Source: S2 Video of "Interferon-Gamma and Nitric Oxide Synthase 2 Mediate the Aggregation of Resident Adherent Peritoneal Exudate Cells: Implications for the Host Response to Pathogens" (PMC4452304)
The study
The authors culture resident adherent peritoneal exudate cells (APECs) from C57BL/6 and Nos2-/- mice. By the paper's markers these are about 80% macrophages, with a minor B220-positive population. They test how the cytokine interferon-gamma (Ifnγ) and nitric oxide made by Nos2 affect the cells' behaviour.

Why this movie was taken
It belongs to a set of live-imaging movies used to track single cells by hand and measure their velocity; an untreated C57BL/6 movie is the comparison. Here C57BL/6 (Nos2-intact) APECs received 25 U/ml Ifnγ and were filmed 18–24 h after it was added. Single panel, grey transmitted light, no fluorescent marker; 40X, 37°C, 5% CO2. One image every 5 min, played at 9 frames per second; the file repeats frames, and its count of distinct frames does not exactly match 6 h at that interval. No clock is printed. Scale bar 25 µm.

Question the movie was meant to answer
How do Ifnγ-treated APECs move during this period, and what happens to their shape and position relative to one another?

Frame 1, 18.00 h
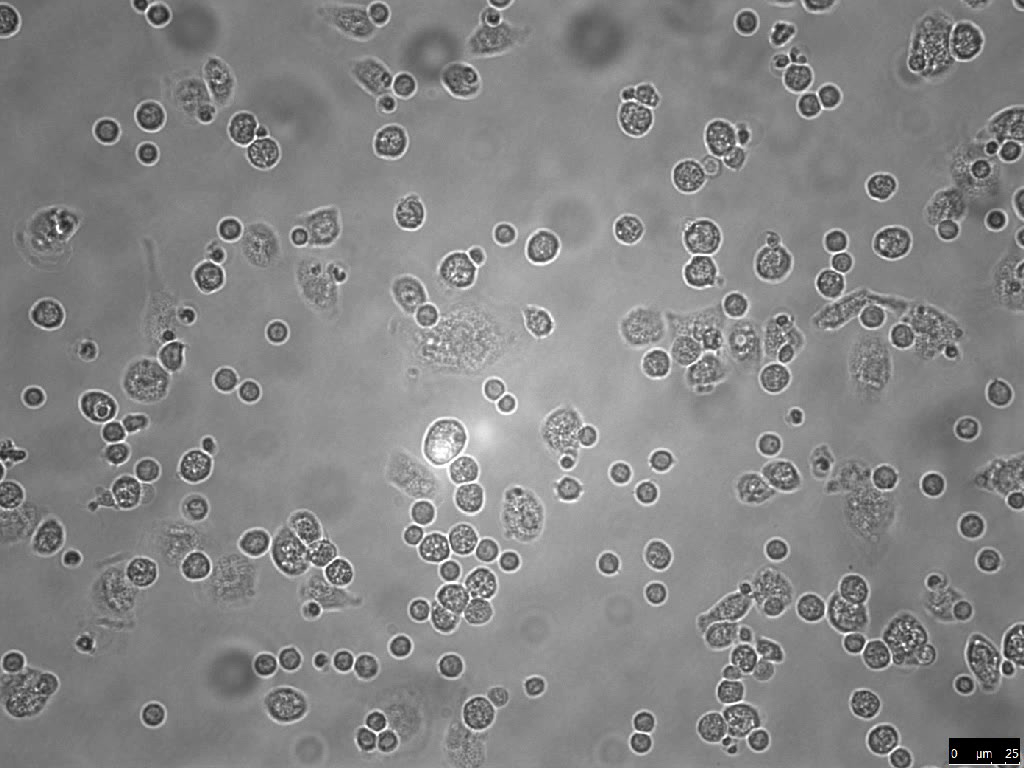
Resident peritoneal macrophages normally patrol the body cavity, engulfing debris and microbes; on a culture surface they attach through integrins and spread by pushing out actin-rich lamellipodia. A minority of the culture is B220-positive, probably B cells, which tend to be smaller and rounder. Ifnγ acts through its receptor and JAK–STAT1 signalling, which in macrophages is known to induce Nos2, the enzyme that makes nitric oxide from arginine. These cells can make Nos2, so the experiment asks how they move, change shape and associate once this programme has had 18 h to develop. Nothing in the image reports Nos2 or nitric oxide directly.

At this point the population is mixed. Many cells are round and bright-edged, so they are thick and little spread. Others, presumably macrophages, lie flat with granular cytoplasm and faint, thin margins, and a few are elongated or carry a tapered tail, a shape that suggests polarity but does not prove migration. The small, smooth round cells are probably lymphocytes, though size alone cannot settle identity. Many cells sit singly, while others touch in pairs, short chains and loose clusters, often with a small round cell against a larger granular one. Whether these contacts are stable, or bring engulfment, only later frames can show.

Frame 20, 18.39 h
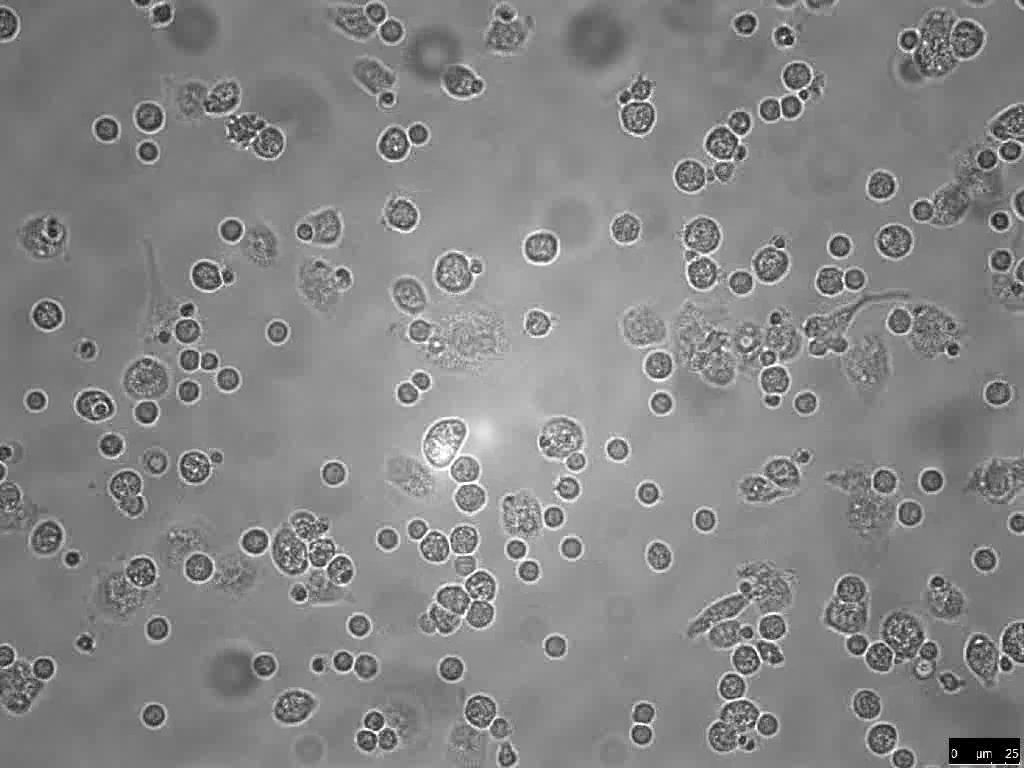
Over these 24 minutes the two populations separate by mobility. Most large granular cells, presumably macrophages, keep their places, as expected for cells held by substrate adhesions, while many small round cells change position. One small pair travels together, roughly 30 µm, past the large bright cell. These round cells show no clear leading edge, so they may be loosely attached and drifting rather than crawling.

Some macrophage-like cells change shape with little net travel. The elongated cell beside the flat granular ones gathers its body into a lobed mass at one end, leaving a long, thin process, probably through actomyosin contraction while the far end stays anchored. Another, in the lower cluster, lengthens into a tapered spindle. Several large-cell contacts persist, whereas small-cell contacts form and break.

One round cell, still touching its partner, abruptly becomes covered in blebs by 18.39 h. Early apoptosis is plausible, but reversible blebbing remains possible, and one cell cannot implicate Ifnγ or nitric oxide.

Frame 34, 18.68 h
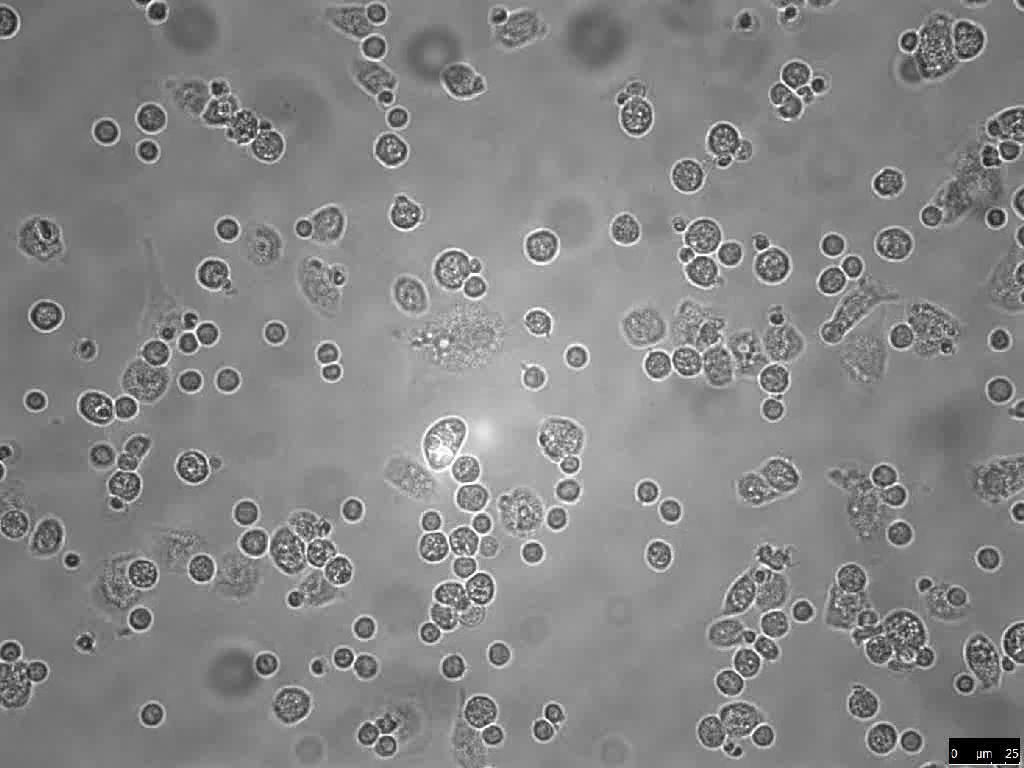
The macrophage-like cells are remodelling where they stand. The elongated cell among the flat granular ones gathers its lobes into one thicker body while its long process shortens, so cytoplasm and contractile cortex are probably being drawn together along an anchored extension. In the lower cluster, the spindle draws in its tapered tail late in the interval, while its ruffled, flat neighbour withdraws much of its margin; both stay in contact. Contraction without comparable outgrowth gives shape change with little travel.

Small round cells keep moving while similar ones stay put. The pair that passed the bright cell travels roughly another 30 µm, and another pair near the lower edge does much the same. Several share a general direction, which strengthens the case for drift. Two others meet, travel together, then part.

The blebbed cell in the upper chain does not smooth out again: it stays lumpy for the whole interval, looks more compact, and still touches its partner. Reversible blebs usually come and go within minutes, so this persistence favours early apoptosis, though its fate is not yet decided.

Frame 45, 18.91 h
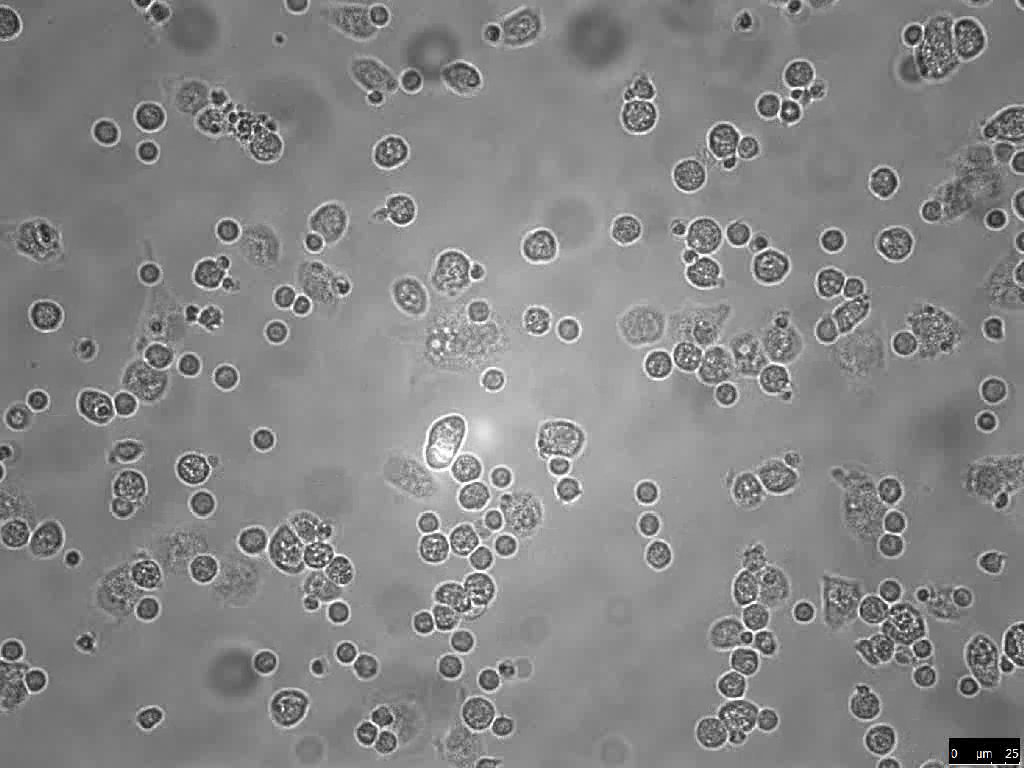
Contraction still outpaces outgrowth in several macrophage-like cells, so they compact in place. The elongated cell among the flat granular ones loses its process, mostly after 18.82 h, and becomes a short oval. A small round cell is now distinct at its end, so part of the earlier "lobed body" may have been this neighbour. In the lower cluster, the spindle also rounds up without leaving its contacts. Rear release with forward crawling would have carried these bodies farther.

One small round cell travels steadily for about 40 µm in 14 minutes, and several others shift in broadly the same direction while similar cells nearby stay put. This again fits drift of poorly attached cells, though their differing paths leave some active motility possible. Another touches a granular cell at 18.82 h and then separates, so contact need not mean adhesion or uptake.

The blebbed cell in the upper chain now breaks up. From about 18.78 h its lobes spread into separate bead-like bodies, which reach the granular neighbour on its other side. In apoptosis, caspase-cleaved ROCK1 is known to drive the contraction and blebbing [PMC8087448], so apoptosis is the likely reading, without a marker to prove it. A small round cell near the right margin also turns lumpy late in the interval.

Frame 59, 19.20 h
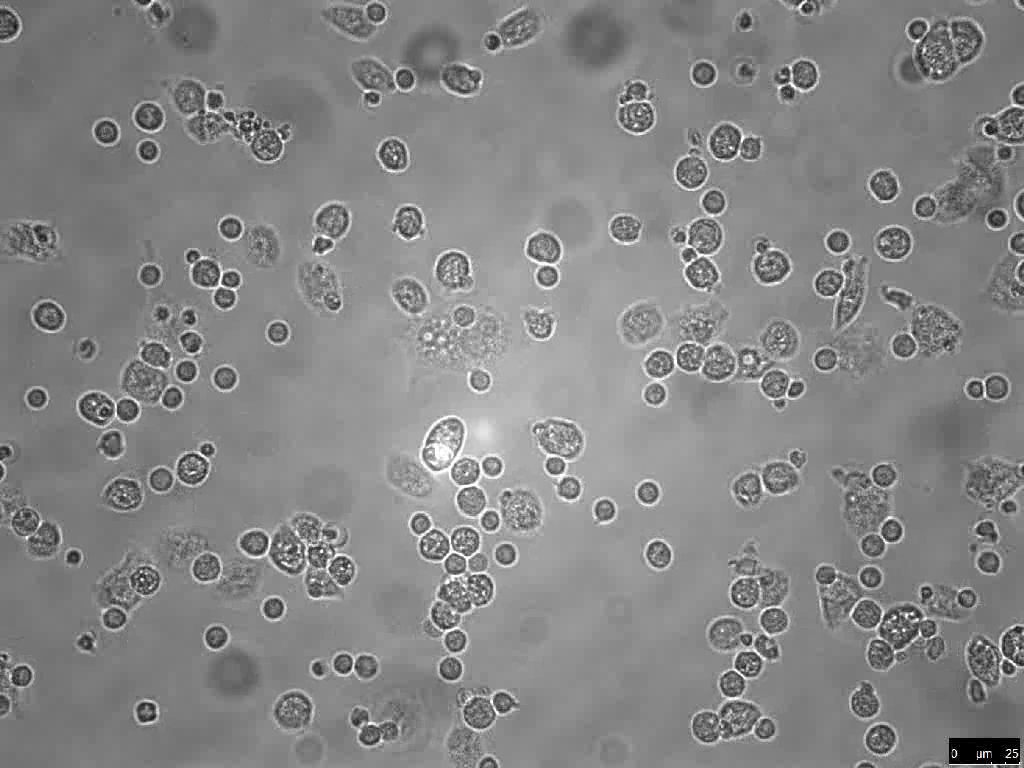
Contraction in the macrophage-like cells is reversible. The cell among the flat granular ones that had shortened to an oval re-extends from about 19.09 h into a slender, tapered spindle roughly 27 µm long. Its centre shifts little, so actin-driven protrusion now probably outweighs cortical contraction without producing much migration. Most other large granular cells also stay near their neighbours.

Small cells remain the most mobile, and some now deform as they move. Around 19.1 h two small cells beside this spindle turn slender; one lies next to the very flat granular cell, where a round cell sits by 19.18 h. Such rapid elongation needs the cell's own actin and cortex, so it suggests crawling. Round cells still behave differently: one isolated cell travels about 35 µm in 17 minutes and ends beside a granular cell, and several others shift the same general way. In a column of three similar cells, only the middle one leaves, moving about 16 µm. A shared current acting on unequally attached cells explains these well, and drift alone could create new contacts.

In the upper chain, the material persists as a cluster of small, bead-like bodies, as expected of a fragmented dead cell; its cause remains unknown.

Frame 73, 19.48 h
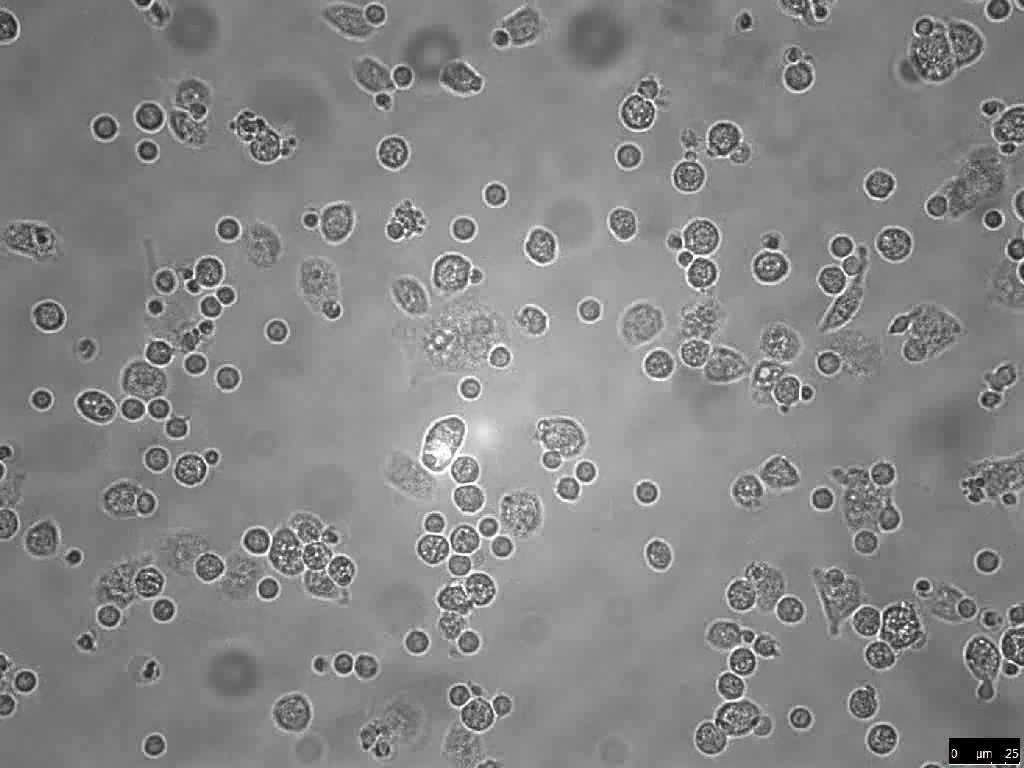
A second cell now shows death-like fragmentation. A round, granular cell in the upper middle of the field abruptly becomes a cluster of bead-like bodies by about 19.30 h and still looks so at 19.48 h. That persistence favours apoptosis over brief blebbing, without identifying its trigger. The older beads in the upper chain gather against a neighbouring granular cell; clearance by that cell is possible, but no uptake is visible.

Surviving macrophage-like cells keep reshaping near where they stand. In the row of round cells, one becomes flattened and pointed from about 19.34 h, probably as new actin-driven protrusion and adhesion let it spread. The spindle stays extended, with its body shifted a little and a thinner tail.

Small cells now show two kinds of movement. The round ones that travel farthest, more than 20 µm each, still share one general heading, which fits drift. A slender small cell, if it is one cell throughout, instead works its way around the edge of the large granular cell beside the spindle, changing from bent rod to triangle as it goes. That curved path along another cell suggests crawling. One round cell overlying a very flat granular cell appears to slide to its margin, so overlap need not mean engulfment.

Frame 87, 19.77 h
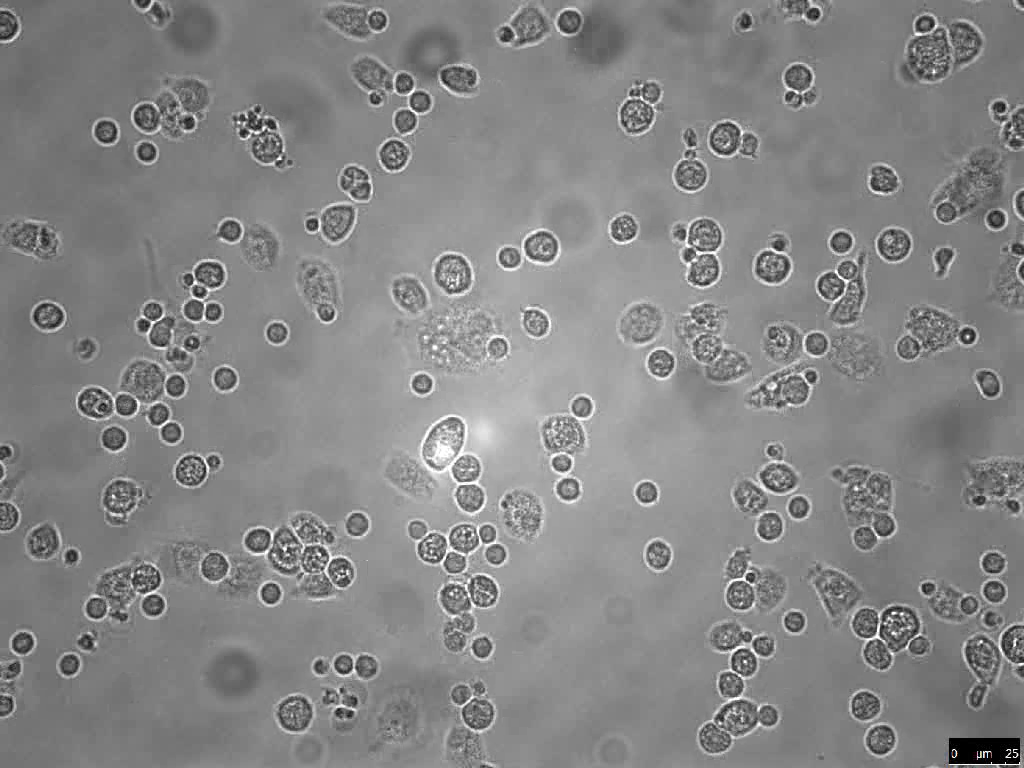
Loosely attached cells are probably drifting together. At least four small round cells, starting far apart, each travel about 40–50 µm on nearly parallel paths, while similar ones stay put. Two move side by side and come to rest between granular cells, making a new chain. This supports a shared current, so new contacts need not reflect attraction. The slender small cell does otherwise: it leaves the edge of the large granular cell by about 19.69 h and continues alone, changing shape between images, which fits crawling.

The second cell I called fragmented needs revising: its beads appear to gather by about 19.63 h into a compact, lobed body that then shifts roughly 20 µm in a similar direction. Reversible blebbing is again possible, as is a dying, detached cell being carried along. The upper-chain beads remain distinct beside their granular neighbour, still without visible uptake.

Macrophage-like cells keep remodelling locally. In the cluster of flat granular cells, one spreads into a tapered shape, probably by new protrusion and adhesion, while the nearby spindle draws in its far end but keeps a thin tail.

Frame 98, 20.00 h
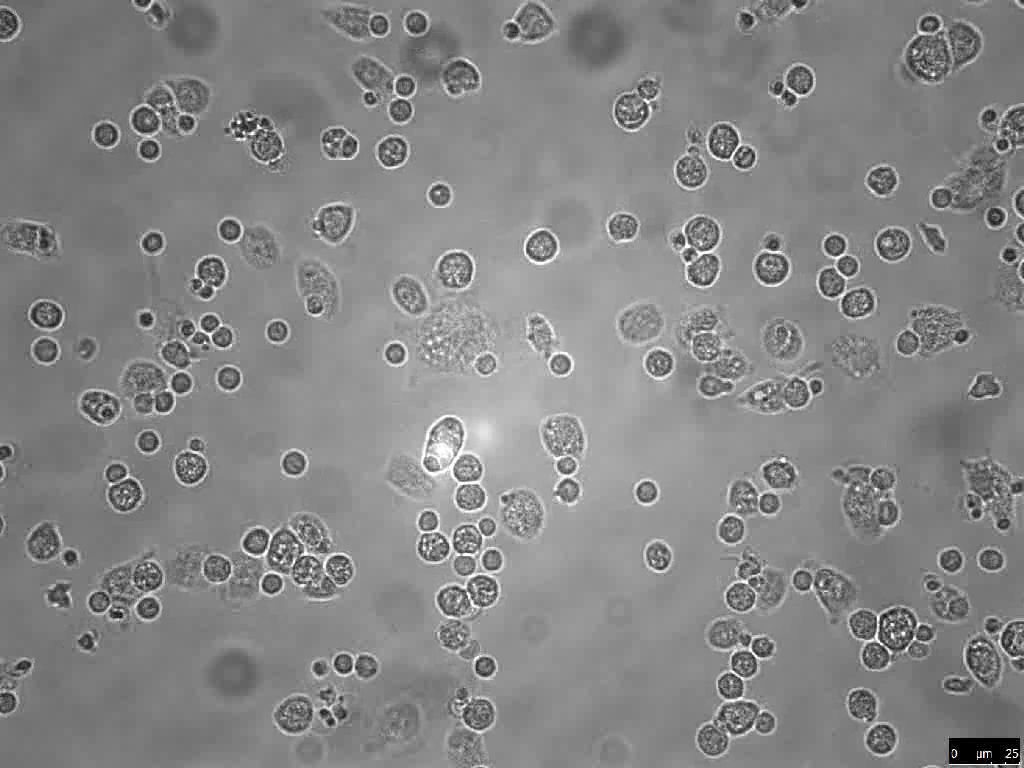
Anchored cells keep changing shape while loosely attached ones are carried past them. Several macrophage-like cells reshape with little travel: the long, tailed cell on the right draws in its tail and rounds up abruptly after 19.96 h, probably as cortical tension overcomes weakened adhesion. In contrast, a round cell beside the very flat granular one spreads by 19.96 h into a pointed spindle, presumably through new protrusion. Spreading and rounding therefore run side by side rather than as one synchronized response.

Small round cells progress steadily on similar diagonal paths. Two starting far apart, one leaving a large cell it touched and one leaving the lower cluster, each cover about 35 µm, while similar cells nearby stay still. This further supports drift with unequal attachment, and shows that contact often does not hold these cells. Another leaves a granular cell and ends beside the new spindle. The slender small cell near the upper right covers a similar path, about 35 µm, but turns back and forth and stays in one neighbourhood, so it is probably crawling rather than drifting.

The upper-chain beads change little, so neither dispersal nor clearance is under way yet.

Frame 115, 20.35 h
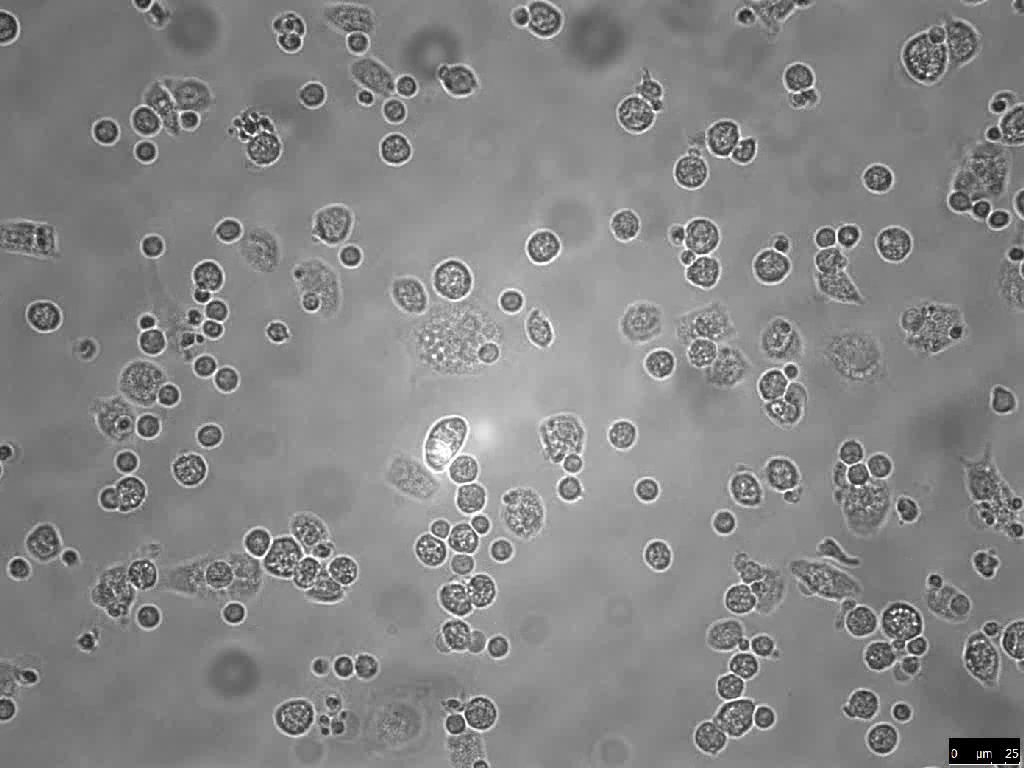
Loosely attached and anchored cells continue to differ, and several small cells now show active shape changes. A small angular cell near the right margin stays almost in place while becoming pointed, two-lobed, spindle-like and triangular again, which suggests actin-driven deformation. A strongly elongated, forked small cell appears in the lower right by 20.27 h and is already changing place between images. Drift therefore does not explain all small-cell behaviour, even though several round cells still follow similar diagonal paths. One leaves a granular neighbour and travels roughly 55 µm, and the cell that had reached the new spindle moves away, so that contact was brief.

Among the presumed macrophages, rounding is quickly reversed: the cell that lost its tail and rounded up just before 20.00 h, beside its round neighbours, spreads again by 20.06 h and tapers by 20.35 h. Nearby, a granular spindle withdraws its tail after 20.23 h and compacts against its round partner. Protrusion and contraction remain local and unsynchronized.

A small cell beside the re-spreading one blebs around 20.19 h, then smooths while joining its neighbours, which shows that blebbing can be reversible. The upper-chain beads stay much as they were.

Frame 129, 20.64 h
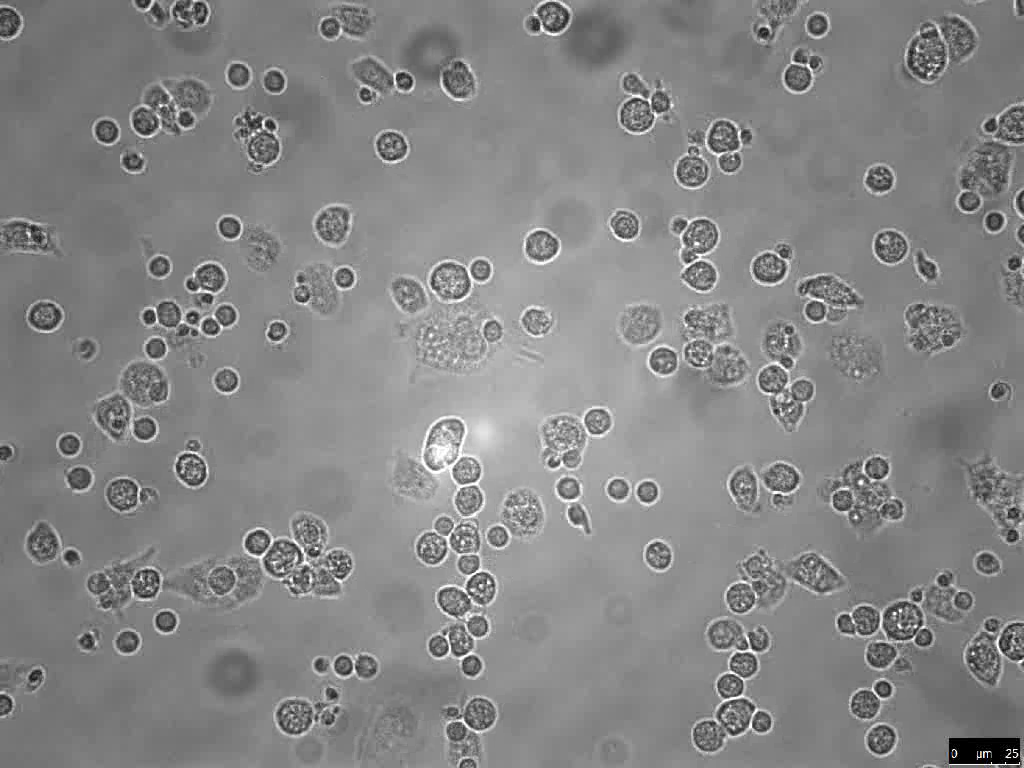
Some small cells are migrating actively, and one now does so over a long distance. The curved, elongated cell beside the lower right-hand spindle, if it is the same cell in each image, crosses the open space in 17 minutes, a path of roughly 95 µm. It ends near the round cells below a granular macrophage-like cell, with its body in front and a thin tail behind. That polarity suggests amoeboid crawling, with protrusion at the front and contraction at the rear, although most of its course runs much the same way as the drift. The slender small cell near the upper right, seen there earlier, leaves the cells it had joined by 20.43 h and moves back across open ground, against that heading. Their type is unknown, but drift alone does not explain these displacements.

Large cells still reshape locally. The oval beside the very flat cell rounds up by 20.45 h, while the tapered upper-right cell stretches into a spindle as two round neighbours leave. A granular cell in the lower-left cluster extends a pointed process.

The upper-chain bead cluster looks slightly smaller by 20.64 h; dispersal or uptake could explain this, and neither is resolved.

